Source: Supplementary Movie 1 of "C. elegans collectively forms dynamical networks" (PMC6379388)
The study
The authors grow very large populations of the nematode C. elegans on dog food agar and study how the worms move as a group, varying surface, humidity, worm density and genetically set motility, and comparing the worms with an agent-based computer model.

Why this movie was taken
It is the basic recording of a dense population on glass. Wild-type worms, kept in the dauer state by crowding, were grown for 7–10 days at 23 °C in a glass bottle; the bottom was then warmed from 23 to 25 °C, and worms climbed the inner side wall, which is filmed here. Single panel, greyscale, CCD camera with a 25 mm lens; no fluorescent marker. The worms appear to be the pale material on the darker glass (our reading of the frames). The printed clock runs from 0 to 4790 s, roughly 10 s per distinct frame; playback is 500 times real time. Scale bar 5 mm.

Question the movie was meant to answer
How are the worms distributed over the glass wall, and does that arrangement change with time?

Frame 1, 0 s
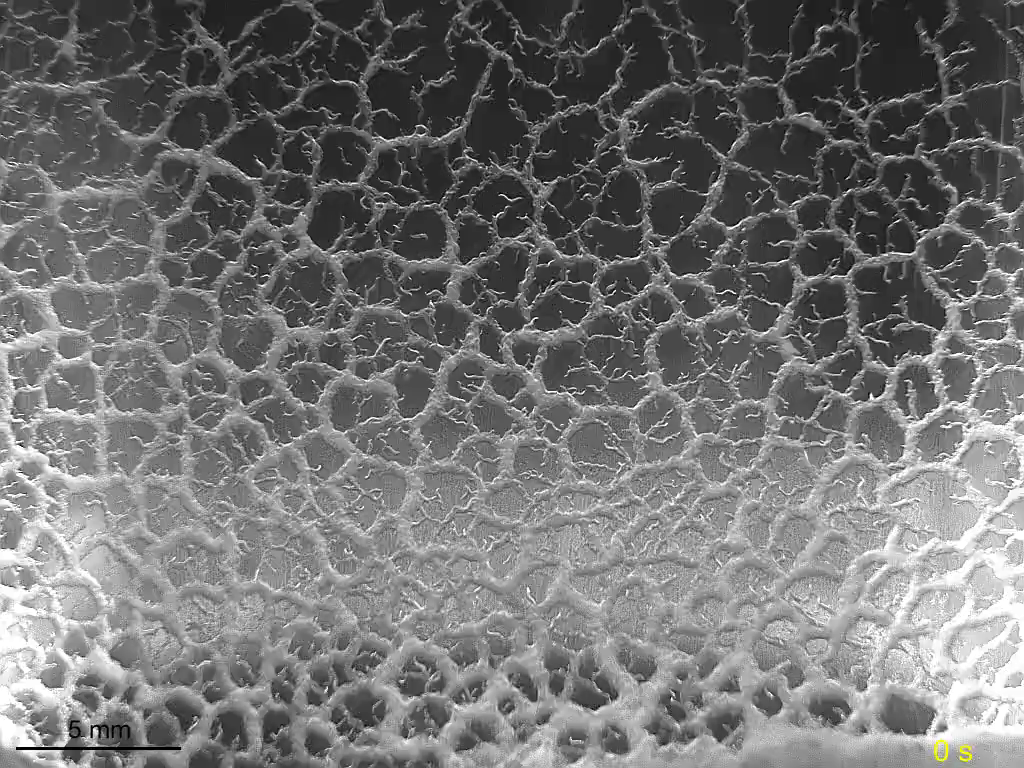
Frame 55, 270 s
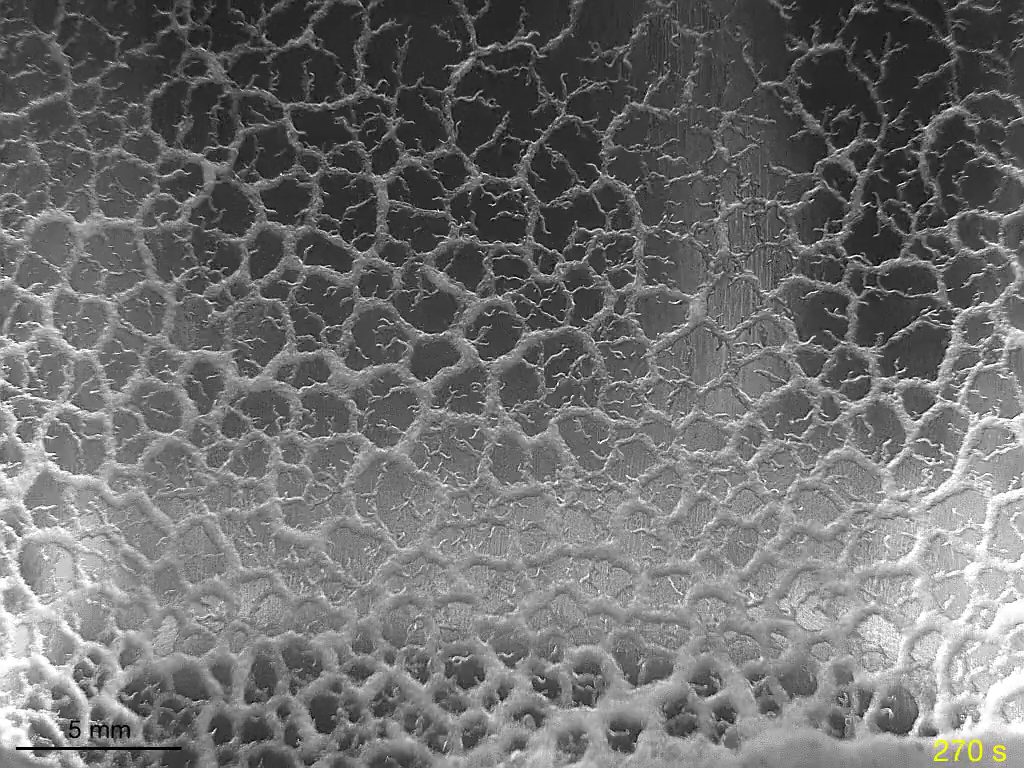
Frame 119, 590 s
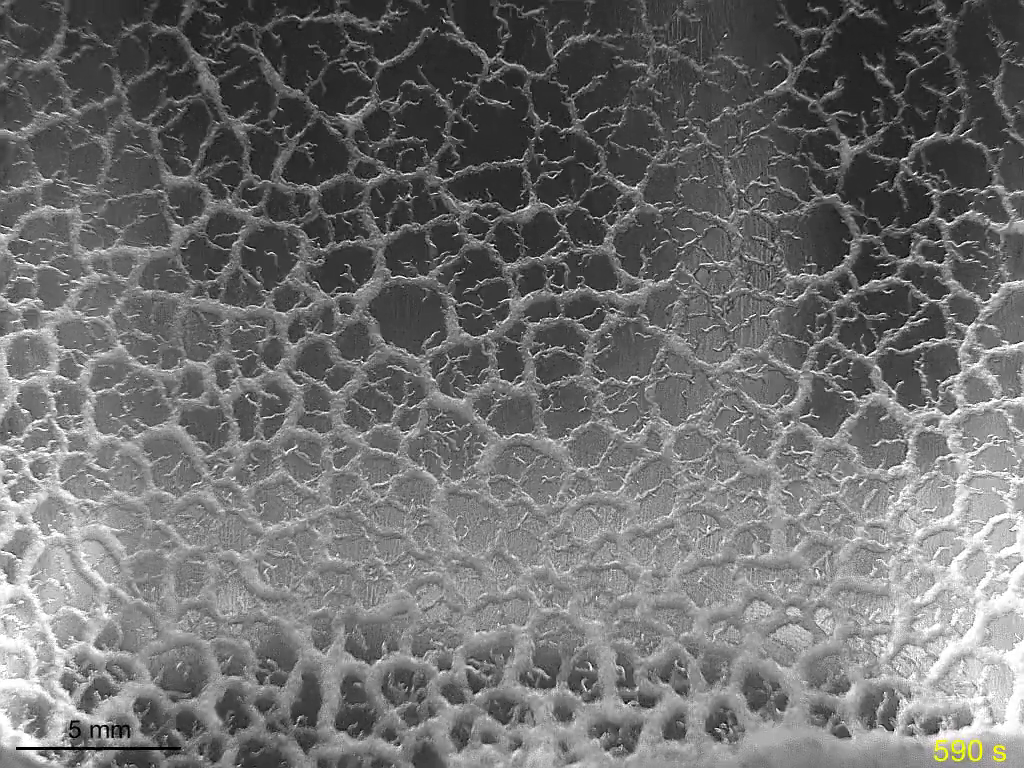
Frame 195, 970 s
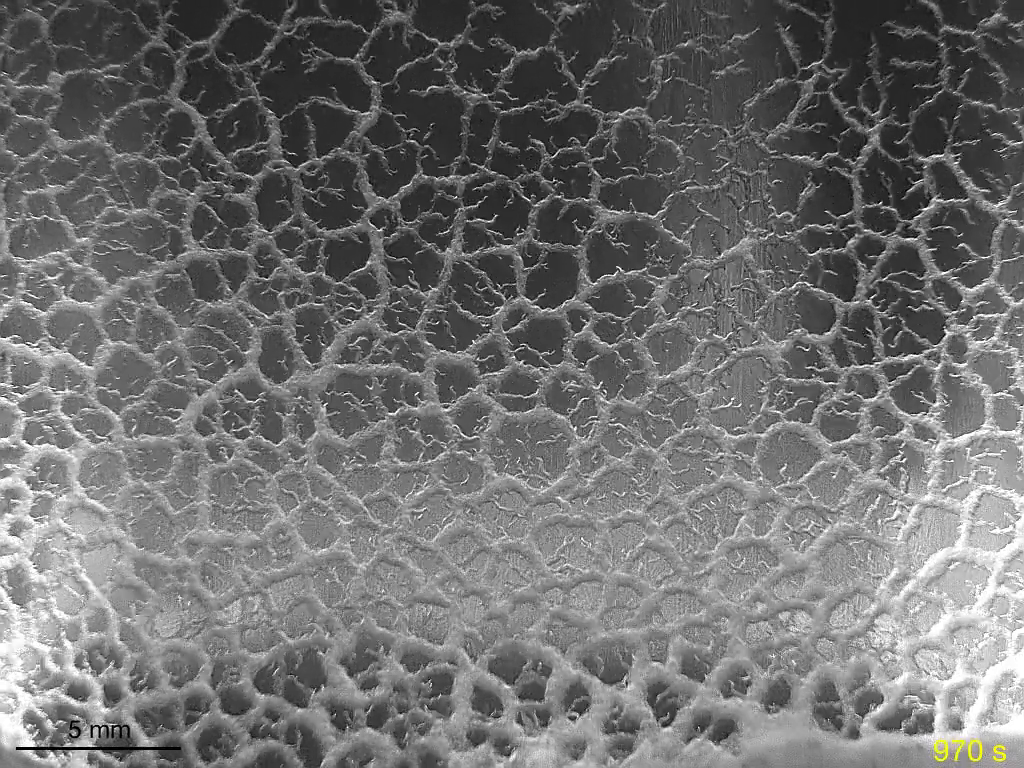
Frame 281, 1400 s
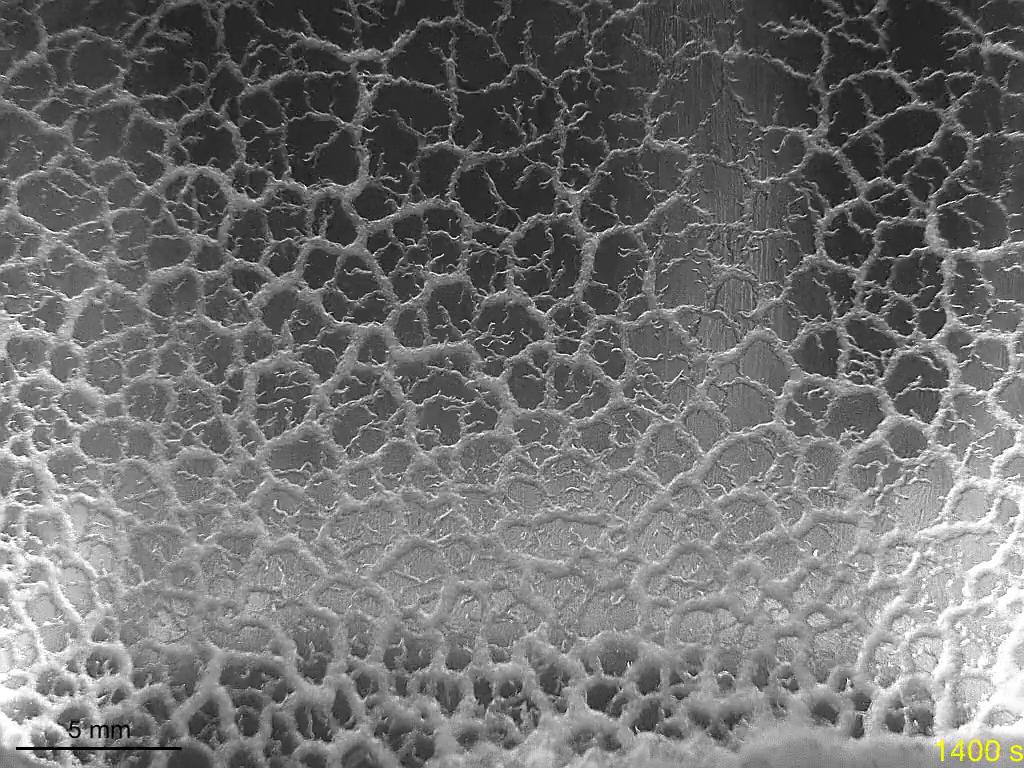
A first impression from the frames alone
The worm mesh treadmills: it sinks several millimetres in total while its height profile barely changes. Earlier notes measured a steady floorward creep of about 1.5-2 µm/s at every height measured on the central wall. Over 4790 s this adds up to about 7-10 mm, a large part of the filmed wall. The floor boundary stays put, so camera or bottle slip is unlikely. Passive sinking of that size should have stripped the upper third of the wall, yet only the uppermost 2 mm lost cover, and by about a third. Inference: worms must move upward relative to the mesh, or be recruited at the top, in an amount close to the sinking flux. The pattern and the worms would then move in opposite directions. Possible drivers are gravity on wet bundles, a draining water film, or walls that are lost on one side and rebuilt on the other, so that the pattern moves without the worms. A companion horizontal network is reported in the notes to show no net drift.

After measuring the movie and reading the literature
The worm mesh on a wall slowly sinks
In one bottle, the living net that crawling worms build on a vertical glass wall drifts downward by roughly 6 mm in 80 minutes without the filmed wall emptying; what drives it, and whether worms climb back up, was not tested.

What could not be tested comes first. No other movie shows a vertical wall, nobody tilted this bottle, and worms cannot be followed across 10 s steps. So the cause of the drift, and any upward return of worms, are inferences from one bottle.

Crowded dauer worms on the inner wall of a bottle gather into a net of wet bundles. The first reader claimed that this net sinks throughout while its height profile hardly changes, so that worms must flow back up.

The sinking is real. The pattern moves toward the floor in 11 of 11 height strips and 25 of 25 tiles, averaging 1.35 µm/s with almost no sideways motion. The value depends on the window: thin strips give about 1 µm/s, a tall window 1.68. The total is about 6.5 mm, range 4.4-8. Glass marks and the floor edge stay put. It is not a uniform glide: bundles pause, then run down, a third of samples move up, and the lower right wall is slower. Two horizontal lids show no comparable drift at 20 s lag; longer lags are uninformative there.

Thick near-horizontal bundles sink about twice as fast as thin ones (1.71 against 0.86 µm/s), after allowing for height, though the rise is uneven within height bands. This fits weight acting on wet bundles. Image contrast also grows with thickness, and I did not repeat the test on a lid.

The treadmill is less secure. The frame's upper edge is probably not the top of the net: Fig. 1a shows mesh up to the bottle's shoulder, and bundles enter from above. The upper third therefore need not empty. Estimated entry covers only about 0.7 of the 2.5 cover-millimetres that sinking should remove from the top 5.5 mm, while 0.14-0.28 was lost. Either worms return upward, or the pattern sinks without carrying all its worms. Cover is a crude proxy and this budget has no error bar. Return would need no sense of direction: published single-worm movement predicts spreading about three times what balance requires. Dauers are also reported to climb against gravity (PMC12670890).

The paper uses this movie for compartment shape and size; Figs. 1 and 4, the text read and the supplements searched do not mention drift. Searches found no sinking animal network. What is left as new is the drift and its link to thickness. The decisive test is to lay the bottle on its side and follow a few labelled worms at 1 s intervals.

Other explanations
(1) Pattern moves, worms do not (walls lost above, rebuilt below): about 0.3. For: fitful motion, constant splitting and merging. Against: no evident reason for thickness dependence. Not excluded.
(2) Draining water film as sole cause: about 0.1. Against: speck and 15 near-static objects do not creep, but stuck objects are a weak test.
(3) Resupply only from above the frame: about 0.2. For: Fig. 1a shows mesh up to the bottle shoulder with a pale rim; bundles enter the upper edge. Against: estimated inflow is about a quarter to a third of outflow. This undercuts the note's premise that the upper third should have been stripped.
(4) Drift toward denser mesh: about 0.15. Against: on the central wall drift is similar where cover is steep and where flat. For: slight outward drift near the bright corners, up to 0.5 µm/s; vertical bundles show +0.30 sideways.
(5) Camera or bottle slip: <0.02.
(6) Directed climbing (negative gravitaxis) as upward flow: possible, untested here.

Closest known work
Nearest opened: PMC6379388 (source; same network and movie). New beyond it: the downward drift, its size, and faster drift of thicker bundles.
PMC12670890 (opened, excerpts): C. elegans dauers tend to move upward in vertical chambers, weakly in light. Same: dauers and gravity. Differs: positions of individuals after 12-24 h, no network or drift; it makes an upward flow unsurprising.
Abstract or title only: PMC8439010 (swimming worms orient downward in liquid); PMC9904398 (simulated microswimmers sediment, gravity against activity); PMC10894264 (active colloids climb a vertical wall); PMC6522220 (C. elegans aggregation and swarming).
None found reporting a sinking worm network (searches 32-36, 40); two last searches did not run, and non-open literature is unseen.

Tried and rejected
Following single worms: 10 s steps too long; pair excess at the expected 20-30 px was zero or negative. One inner range (0-36 px) gave -5.9 µm/s (upward) with CI [-13.1, -0.9], but other ranges span zero or flip sign, so it is not used. Lags of 120-240 s: too decorrelated low on the wall. Lids at 60 s lag: scatter 2-4 µm/s. First planted control rough; repeated with fixed shifts and passed. Camera slip rejected; film drainage alone and drift toward density disfavoured, not excluded.

